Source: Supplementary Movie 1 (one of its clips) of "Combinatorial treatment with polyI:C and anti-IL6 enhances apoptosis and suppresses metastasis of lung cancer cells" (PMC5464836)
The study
The authors treat human non-small cell lung cancer cell lines with polyI:C, a synthetic double-stranded RNA that activates the receptor TLR3, and test cell survival, growth, motility and invasion.

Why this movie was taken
It is part of the scratch wound assay of cell motility. A confluent layer of A549 or NCI-H292 cells in a 96-well plate was scratched with a pin tool, then given polyI:C (10 or 50 µg/mL) or PBS (control) and imaged in an IncuCyte live-cell system. Which cell line and which treatment this clip shows is not labelled, so both are unsure. Single panel, grey transmitted-light image without a described fluorescent marker. The blue area is not explained in the paper; it is probably the analysis software's overlay marking the wound. Images were taken every 30 min over 24 h; the file has 34 frames, so some time points may be missing. The printed clock runs from day 0, 0:00 to day 1, 0:00. Scale bar 300 µm; field 1.43 x 1.84 mm.

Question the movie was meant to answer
How do the wound width and the cells around it behave over 24 h under this condition?

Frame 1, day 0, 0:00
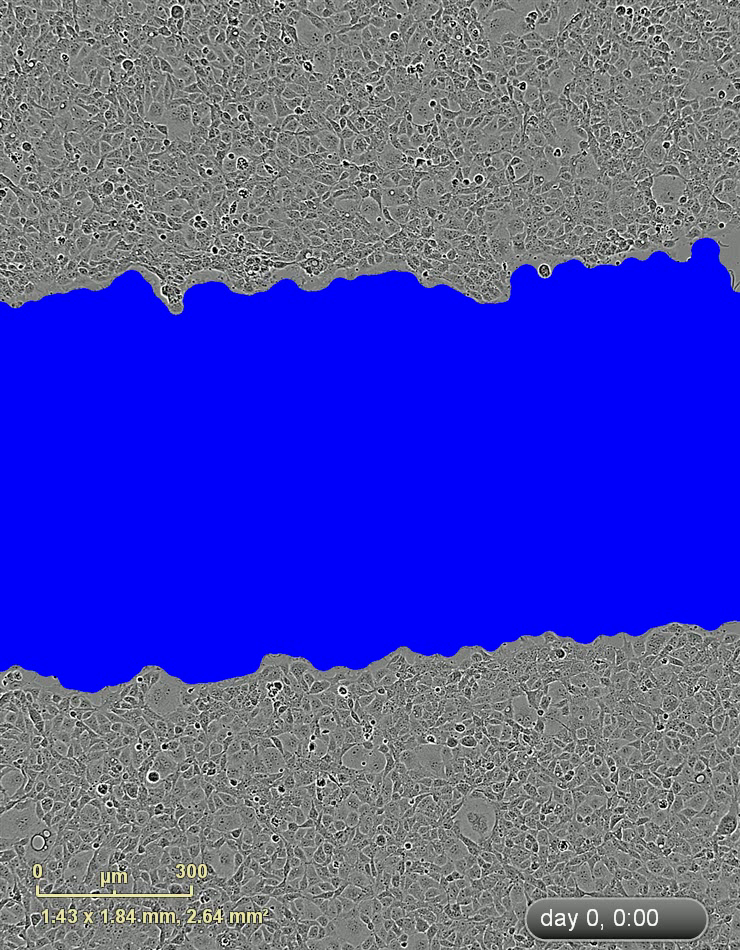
Two sheets of human lung carcinoma cells, A549 or NCI-H292, face each other across a strip that a pin has just stripped bare, and the test is how well they can recolonise it. In epithelial sheets generally, losing neighbours on one side frees edge cells from contact restraint: Rac and Arp2/3-driven actin pushes out lamellipodia, integrins grip the substrate, myosin pulls the body forward, and cadherin junctions drag follower cells along. Division can add cells, but over 24 h migration usually does most of the closing. The study asks whether TLR3, which senses double-stranded RNA and signals through TRIF to NF-κB and IRF3, alters that motility; this clip could be polyI:C or the PBS control.

At time zero the cells have not visibly begun to close the gap, which is about 730 µm wide, so each front would need to cover roughly 365 µm. Behind the margins the cells are packed, flat and polygonal, with scattered very large, spread cells, probably polyploid. Small round refractile cells dot both sheets and could be mitotic, dying or loosely attached. The edges are ragged, with crowded clumps probably torn or folded by the pin. Smooth strips some 20 to 30 µm wide lie in front of the last sharp cell borders on parts of the upper edge; they could be early thin lamellae or bare substrate that the wound overlay missed.

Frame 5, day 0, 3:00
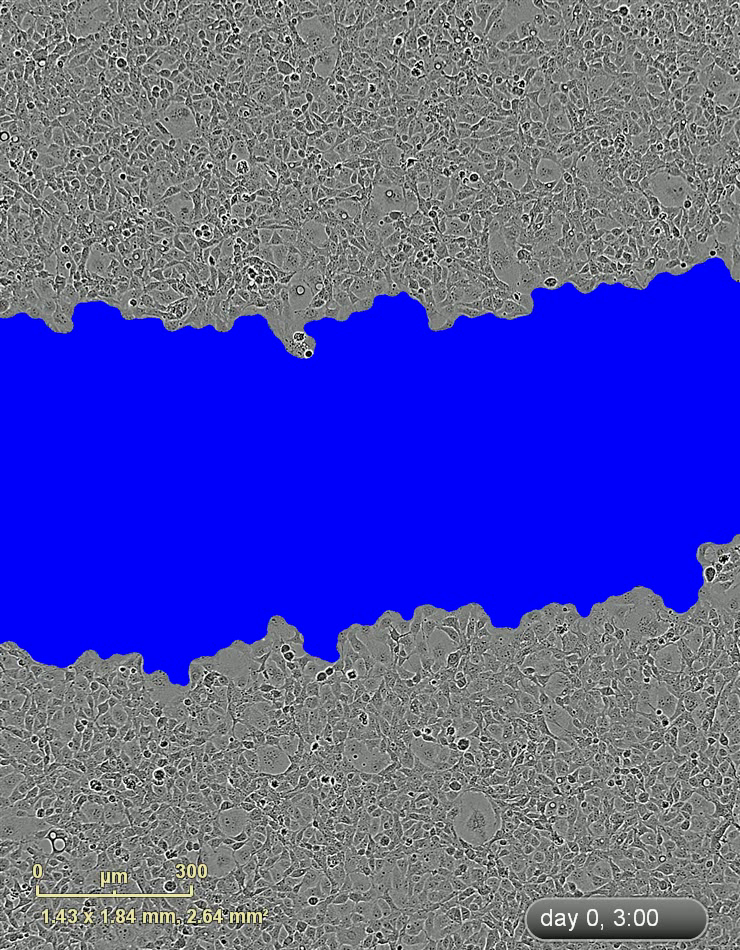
Both sheets are now migrating into the wound, with little delay. The bare strip has narrowed from about 730 to 615 µm in three hours, at a roughly steady pace, so each front advances about 19 µm/h. Large cells well behind the lower edge barely move, so the leading rows are probably spreading and crawling while deeper rows have yet to be drawn in. Division alone could hardly move both fronts this far this soon.

Marginal cells now carry smooth, organelle-poor skirts facing the gap, consistent with actin-driven lamellipodia, and they stay attached to their neighbours. The fronts become more scalloped as some groups outpace others. Two protrusions are probably not fast leaders. The one on the upper edge, which carries granular, refractile round bodies, gains about 70 µm between 1:30 and 2:15, and the clump jutting from the lower edge also appears within 45 minutes. Both are far too fast for this crawling rate, so the overlay more likely uncovered cells that were already there, or loose cells settled. TLR3 effects cannot be judged from this clip alone.

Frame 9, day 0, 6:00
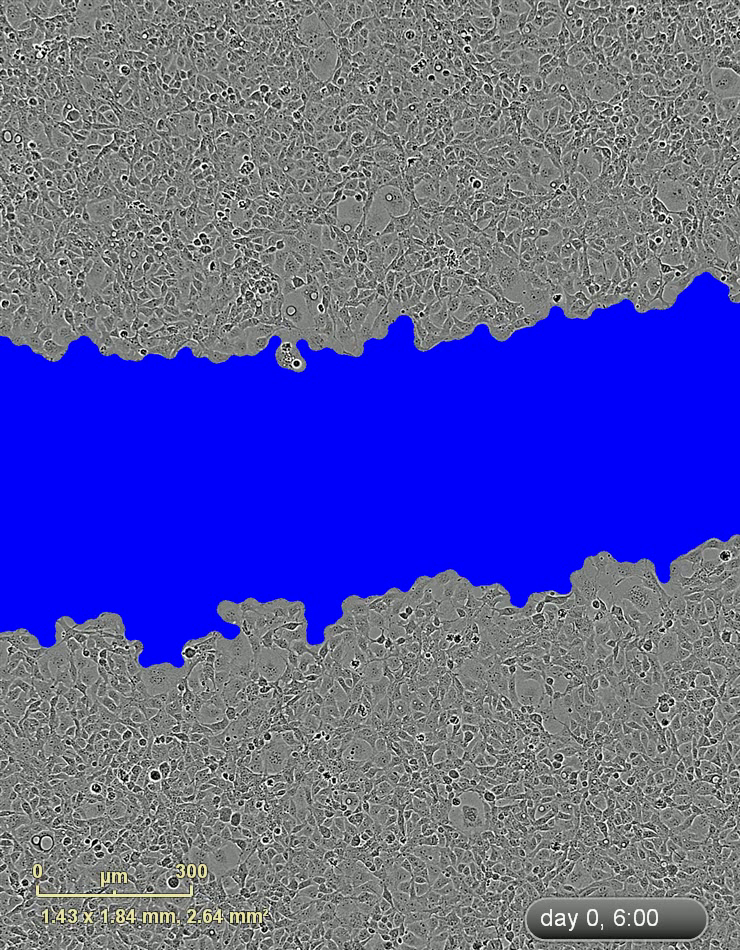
Both sheets keep crawling inward, and the bare strip has narrowed from roughly 615 to 510 µm, about 34 µm/h and close to the earlier pace. A large spread cell just behind the upper margin, marked by a refractile body, travels about 40 µm with the front, while a giant cell deep in the lower sheet shifts only slightly. Movement therefore reaches a short way behind the edge, probably not much beyond 100 to 150 µm, as expected if leading cells pull followers through cadherin junctions.

On the lower margin a pointed group broadens into a blunt, multicellular front, and elongated cells appear behind its smooth skirts. Its members probably compete for or share the lead, while the clefts beside it lag.

The granular protrusion on the upper edge does not behave like a leader group: its tip stalls after early progress, neighbours catch up, and a narrow, vacuolated clump remains, perhaps stressed or dying cells. The clump on the lower margin likewise stays put as the front draws level with it.

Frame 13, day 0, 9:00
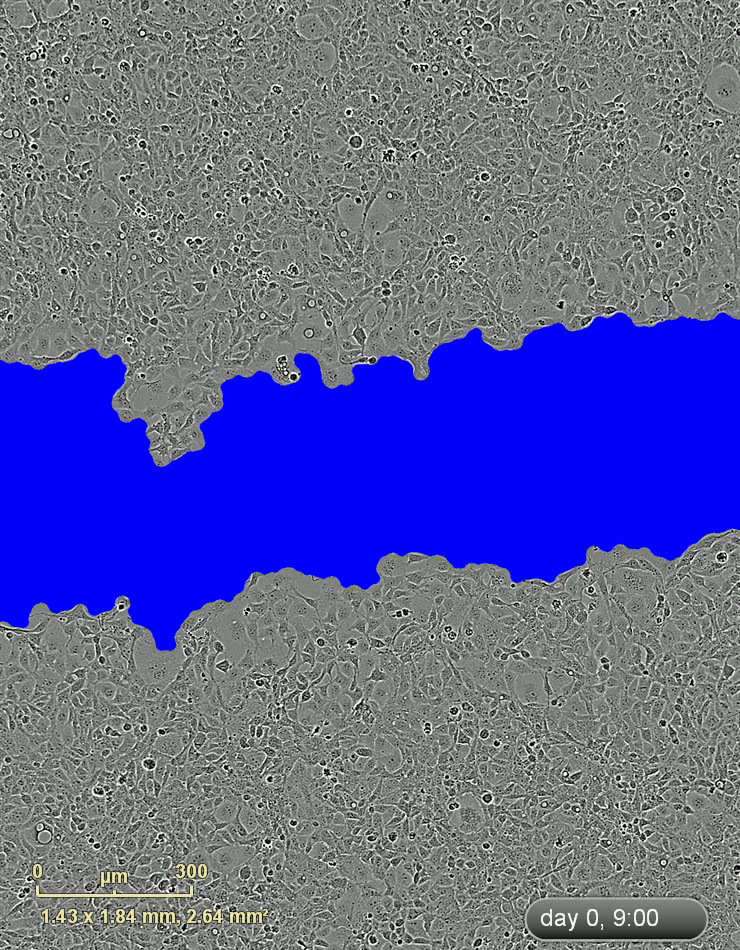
Both sheets keep crawling, but closure is beginning to ease: away from the new peninsula, the bare strip narrows from about 505 to 435 µm, near 24 µm/h against the earlier 34 to 37. Both fronts share the loss, so this is a general slackening rather than one lagging stretch. The cells also even out their fronts. On the lower margin, flanking cells close one cleft, while another narrows from its sides although the giant spread cell at its base advances its edge only about 30 µm. On the upper sheet, a deep notch fills as well. Cells lining a concavity probably keep free edges, and tension along its rim may help draw it in.

The peninsula reaching some 180 µm from the upper margin is probably not a fast invasion. It appears between 6:00 and 6:45 already full of spread cells, and its tip then barely moves. It was more likely an island spared by the pin and hidden by the overlay until migrating cells joined it. The jutting clump on the lower margin may have been a similar island.

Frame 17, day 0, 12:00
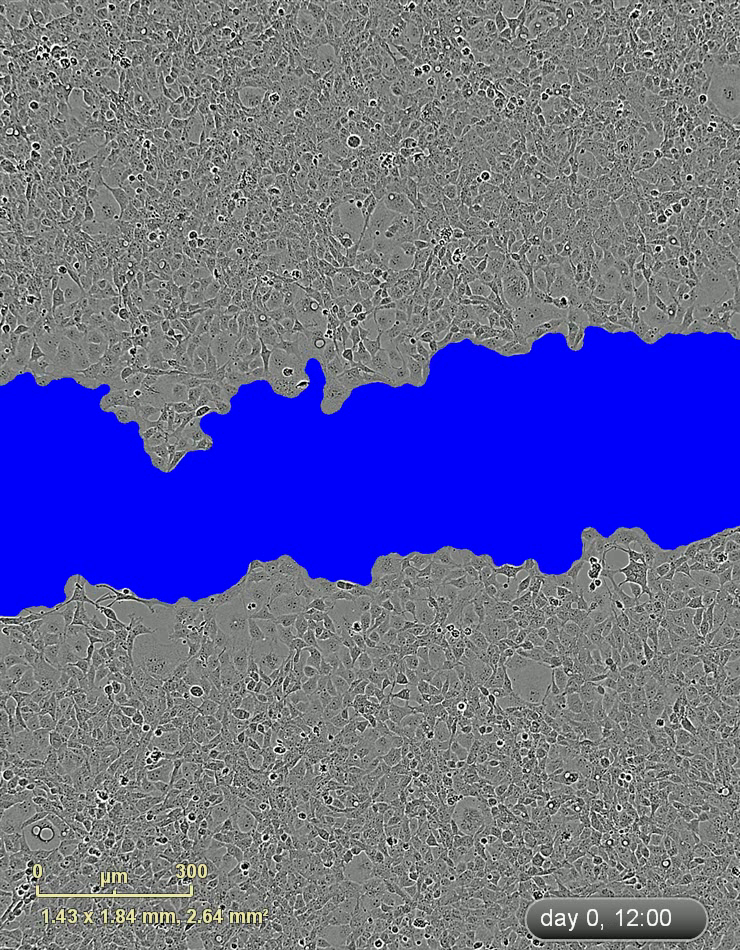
Closure slows further, mostly because the lower sheet is losing pace: away from the peninsula the bare strip narrows from about 435 to 390 µm, near 15 µm/h against 24 over the previous three hours. The upper front still gains roughly 20 to 40 µm in places, while long stretches of the lower one barely advance. The first leading rows have probably spread about as far as they can and now wait on followers to loosen and move up. Delayed TLR3 signalling is possible but not needed: two companion clips of similar cells slow over the same hours.

One very large spread cell in the lower front collapses. It is flat until 11:15, but by 12:00 it has shrunk into a dark star on thin retraction fibres, leaving smooth, emptied patches around it where its edges had been. That is how an adherent cell looks when it loses its grip before rounding up, either to divide or to die.

The cleft at the other giant cell widens until 10:30, then vanishes by 11:15, too fast for crawling, so the overlay partly decides how open it looks. Stretched cells now span it as thin strands.

The peninsula's tip advances only about 10 µm, supporting a spared island.

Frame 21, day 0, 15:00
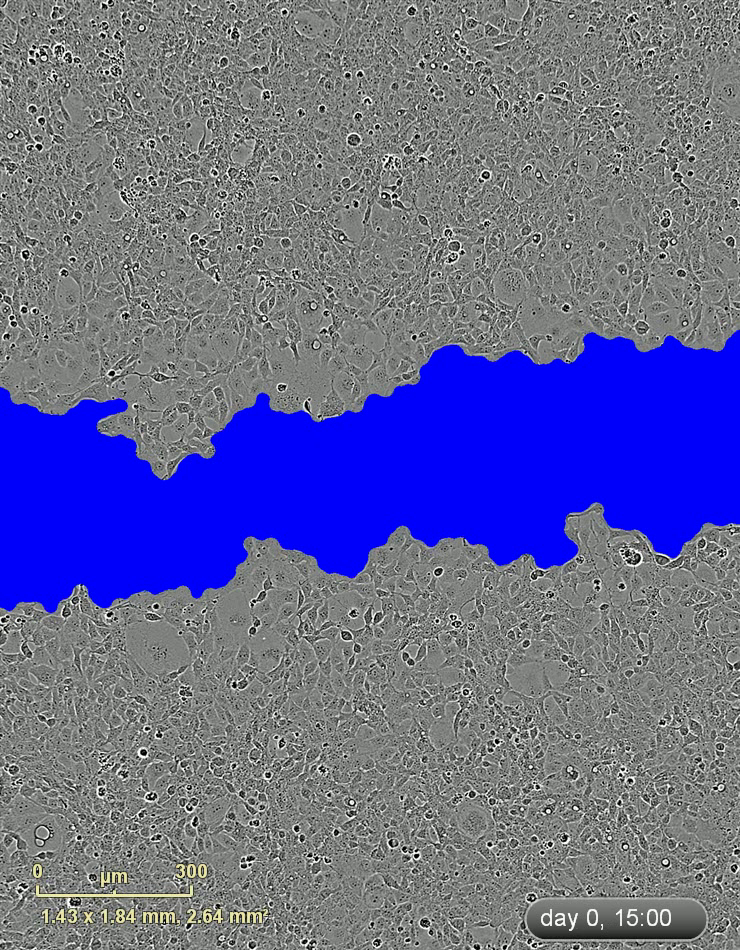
Closure stays slow, the bare strip narrowing from about 390 to 345 µm (roughly 14 µm/h). The upper sheet makes most of the progress, its stretch beside the peninsula gaining up to 60 µm, while long stretches of the lower front gain 20 µm or less. A lower tongue pushes out by 12:45, then holds, as if its leaders outran their followers.

Cells are also consolidating the margins. On the upper edge a finger extends about 50 µm by 14:15, then loses much of that as the notch beside it fills by 15:00. A thin lamella probably bridged the notch, though the overlay may exaggerate the suddenness. The open spaces behind the lower margin, near the surviving giant cell, shrink as compact cells occupy them.

The collapsed giant cell rounds up by 12:45, is a smooth ball at 13:30, and by 14:15 has broken into a cluster of blebs that is still there at 15:00. Blebbing without daughter cells points to death, probably apoptosis or a failed mitosis. TLR3 activation can trigger apoptosis in lung cancer lines [PMC7073031], but one cell cannot show that cause. A neighbour at the margin gives the contrast: round at 13:30, a pair at 14:15, no longer round by 15:00, so it probably divided. The peninsula's tip is nearly static.

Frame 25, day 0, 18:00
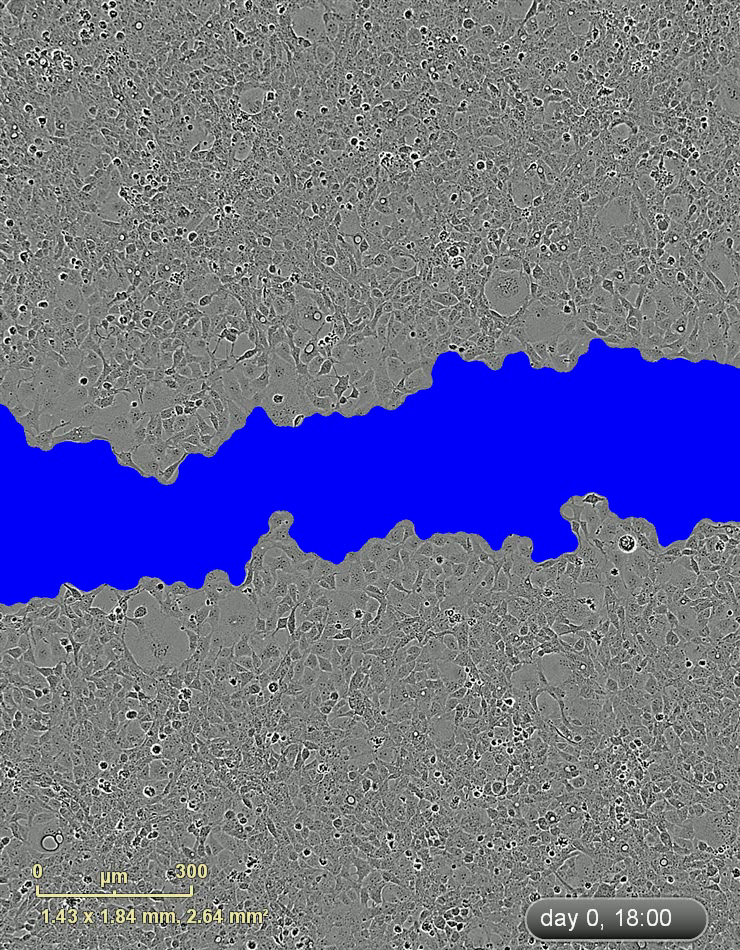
Both sheets keep closing at roughly the recent pace, the bare strip narrowing from about 345 to 300 µm (some 15 µm/h), so migration is no longer slowing noticeably but remains under half its early rate. The upper sheet gains most beside the peninsula. There, a cell reaching sideways from the peninsula extends across the notch, loses its visible link to it by 16:30 and joins the neighbouring front, and the notch fills by 18:00. An elongated cell now lies along the smoothed edge, perhaps under tension, while the peninsula's tip is nearly static.

The lower tongue, which had stalled, advances about 50 µm but narrows into a small head on a thin neck. Its leader probably pulls stretched followers faster than neighbours can support it.

The blebbed remains of the giant cell in the lower front are an irregular, lumpy cluster at 15:45 and one large, granular, refractile ball from 16:30 on. A dead cell that swells as its membrane fails could look like this; more than five hours after rounding, with no daughters, a normal mitosis is very unlikely. Living neighbours spread around it and a second tongue pushes out beside it, so the corpse does not stop the front.

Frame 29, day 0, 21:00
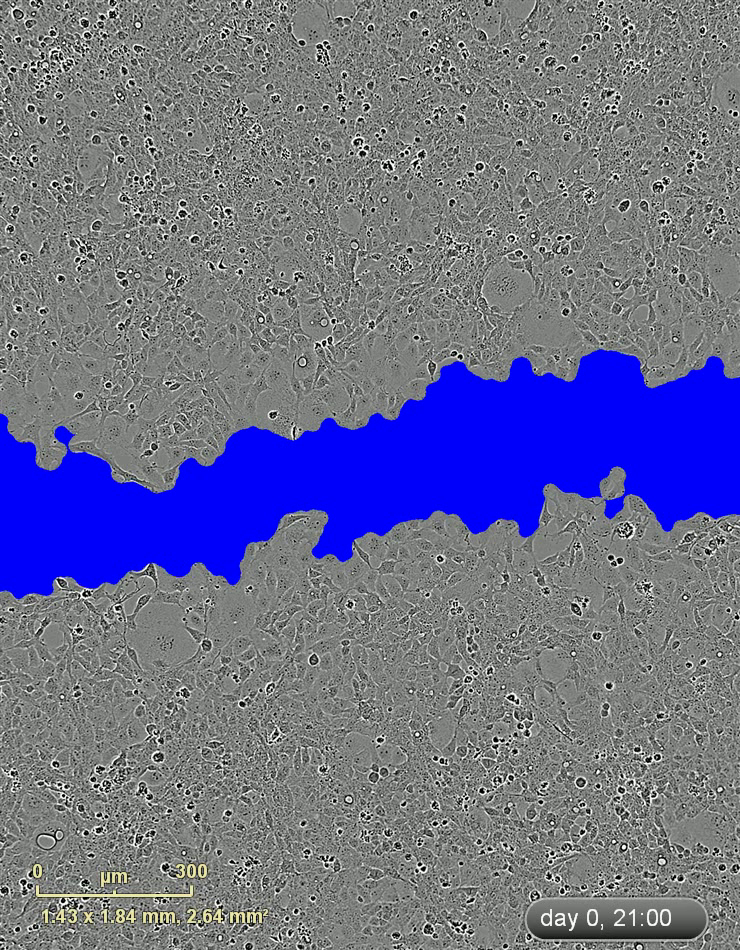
Both sheets keep migrating, narrowing the bare strip from about 300 to 250 µm (roughly 16 µm/h), so closure is steady rather than failing. The lower sheet has regained pace: its front gains about 25 µm on average, slightly more than the upper one, after lagging since 9:00. The cells also reinforce earlier advances: the narrow-headed lower tongue gains almost no reach, but cells fill in its base and it broadens sideways, as if followers have caught up with the leader.

On the tongue beside the dead giant cell, a stretched cell reaches across the neighbouring bay. The bay is excluded from the wound by 19:30, leaving smooth patches behind the cell arc. Such sudden closure suggests bridging, partly exaggerated by the overlay, rather than full cell coverage. By 21:00, a cell at the tongue's tip projects about 30 µm farther, with a gap behind it; its traction probably exceeds junctional support, though thin links may be hidden.

The granular ball persists and looks less smoothly rounded at 21:00, as expected of a dead cell that has not been cleared. Nearby cells still spread normally, so any loss is local here.

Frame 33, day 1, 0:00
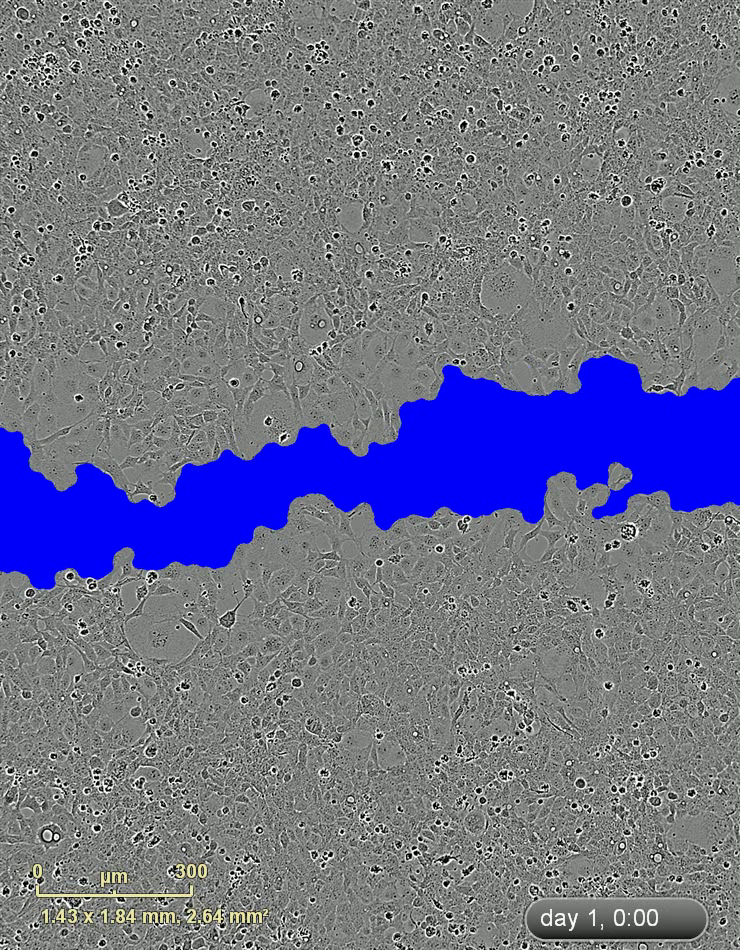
Both sheets are still migrating at 24 h but have not met: the bare strip narrows from about 250 to 200 µm, near 16 µm/h. Overall, cells have recolonised nearly three quarters of the wound, at about 32 µm/h for nine hours and about half that afterward. Local advances continue, so the sheets are slowed rather than arrested.

In the upper sheet, a multicellular finger with elongated cells behind it pushes out roughly 40 µm by 23:15 and another 10 µm by 24:00, probably led by cells pulling followers along. Cells also fill notches around it and beside the peninsula. On the broad lower tongue, the adjoining bay closes by 21:45 across a smooth patch, again suggesting thin lamellae bridging first.

The projecting lower cell reconnects, disappears, then reappears almost in place, so its earlier gap was probably an overlay effect rather than failing junctions. The remains of the giant cell persist while neighbours spread, consistent with local death. Two companion clips of similar cells also close at about half their early rate after 9:00, ending near 150 and 265 µm, so the slowing probably does not depend on one treatment; without labels, the effect of TLR3 on overall speed stays open.

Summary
Two lung carcinoma sheets recolonise a scratch mainly by collective crawling. Free-edge cells probably extend actin-driven lamellipodia and pull attached followers forward, and division may add cells. The bare strip, about 730 µm wide at 0:00, narrowed to about 510 µm by 6:00, near 36 µm/h for the two fronts together. Closure eased to about 24 µm/h from 6:00 to 9:00 (430 µm left) and to about 15 µm/h afterward, leaving about 390 µm at 12:00, 300 µm at 18:00 and 200 µm at 24:00. The lower sheet lagged from 9:00 to 18:00, then regained pace. The fronts became uneven. A peninsula that appeared by 6:45, probably a spared island, was largely absorbed into the upper sheet as its neighbours caught up. A lower tongue stalled near 15:00, narrowed to a thin neck by 18:00, then broadened as followers filled in. A very large cell in the lower front collapsed at 12:00, rounded, and had blebbed by 14:15, probably dying; the front passed around it. Notches and bays closed, some probably by bridging lamellae. The sheets had not met by 24:00, but they were still advancing.

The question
The movie answers this clearly for approximate wound width and partly for cell behaviour. Comparing 0:00 with 24:00, cells closed nearly three quarters of the gap, fast until about 6:00 to 9:00 and then at half speed, without stopping. The frames at 6:00, 12:00 and 18:00 show edge cells moving mostly as connected groups, with tongues advancing and neighbours filling in behind. The opaque overlay makes exact edges, and sudden joins or gaps, uncertain. This clip alone cannot say whether TLR3 activation changed motility, because its cell line and treatment are unlabelled. Two companion clips show similar cells on the same 24 h course. They closed about 80% and 64% of their wounds against 73% here, so this clip is intermediate. If the trio is PBS and the two polyI:C doses, as its design suggests, this is probably the lower dose, but that is a guess from rank and file order. All three clips slow to about half speed after 9:00, so the slowing itself should not be assigned to polyI:C.

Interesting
1. Round, refractile cells fluctuate early, are back at or near their starting number by 12:00, then climb to about 2.4 times that number by 24:00 deep in the upper sheet, while becoming sparser near the fronts. Both companion clips show a similar rise, and the fastest-closing one has the most, so treatment is probably not required; crowding-driven extrusion, mitosis or death could each explain it. Caspase-3/7 and membrane-integrity dyes plus phospho-histone H3, compared across PBS, polyI:C and TLR3 knockout, would separate these.

2. Two giant cells in the lower front meet different fates. One collapses, rounds and blebs between 12:00 and 14:15, while the other stays flat and its nucleus advances only about 70 µm from 6:00 to 24:00 as the front ahead of it gains about 150 µm. Such cells may be polyploid or senescent, moving poorly and perhaps failing in mitosis. I am fairly sure of the behaviours and unsure of the ploidy. DNA content, p21 staining and tracking around many such cells would test this.

3. The lower tongue alternates between reaching forward and being filled in from behind (15:00 to 24:00), suggesting that follower supply limits leaders. In other epithelial sheets followers pull on and help select leaders, whose territory is limited by how far force is transmitted [PMC6110746]. This is tentative, from one tongue. Nuclear tracking with traction-force imaging, then ablating leaders or weakening cadherin, could test it.

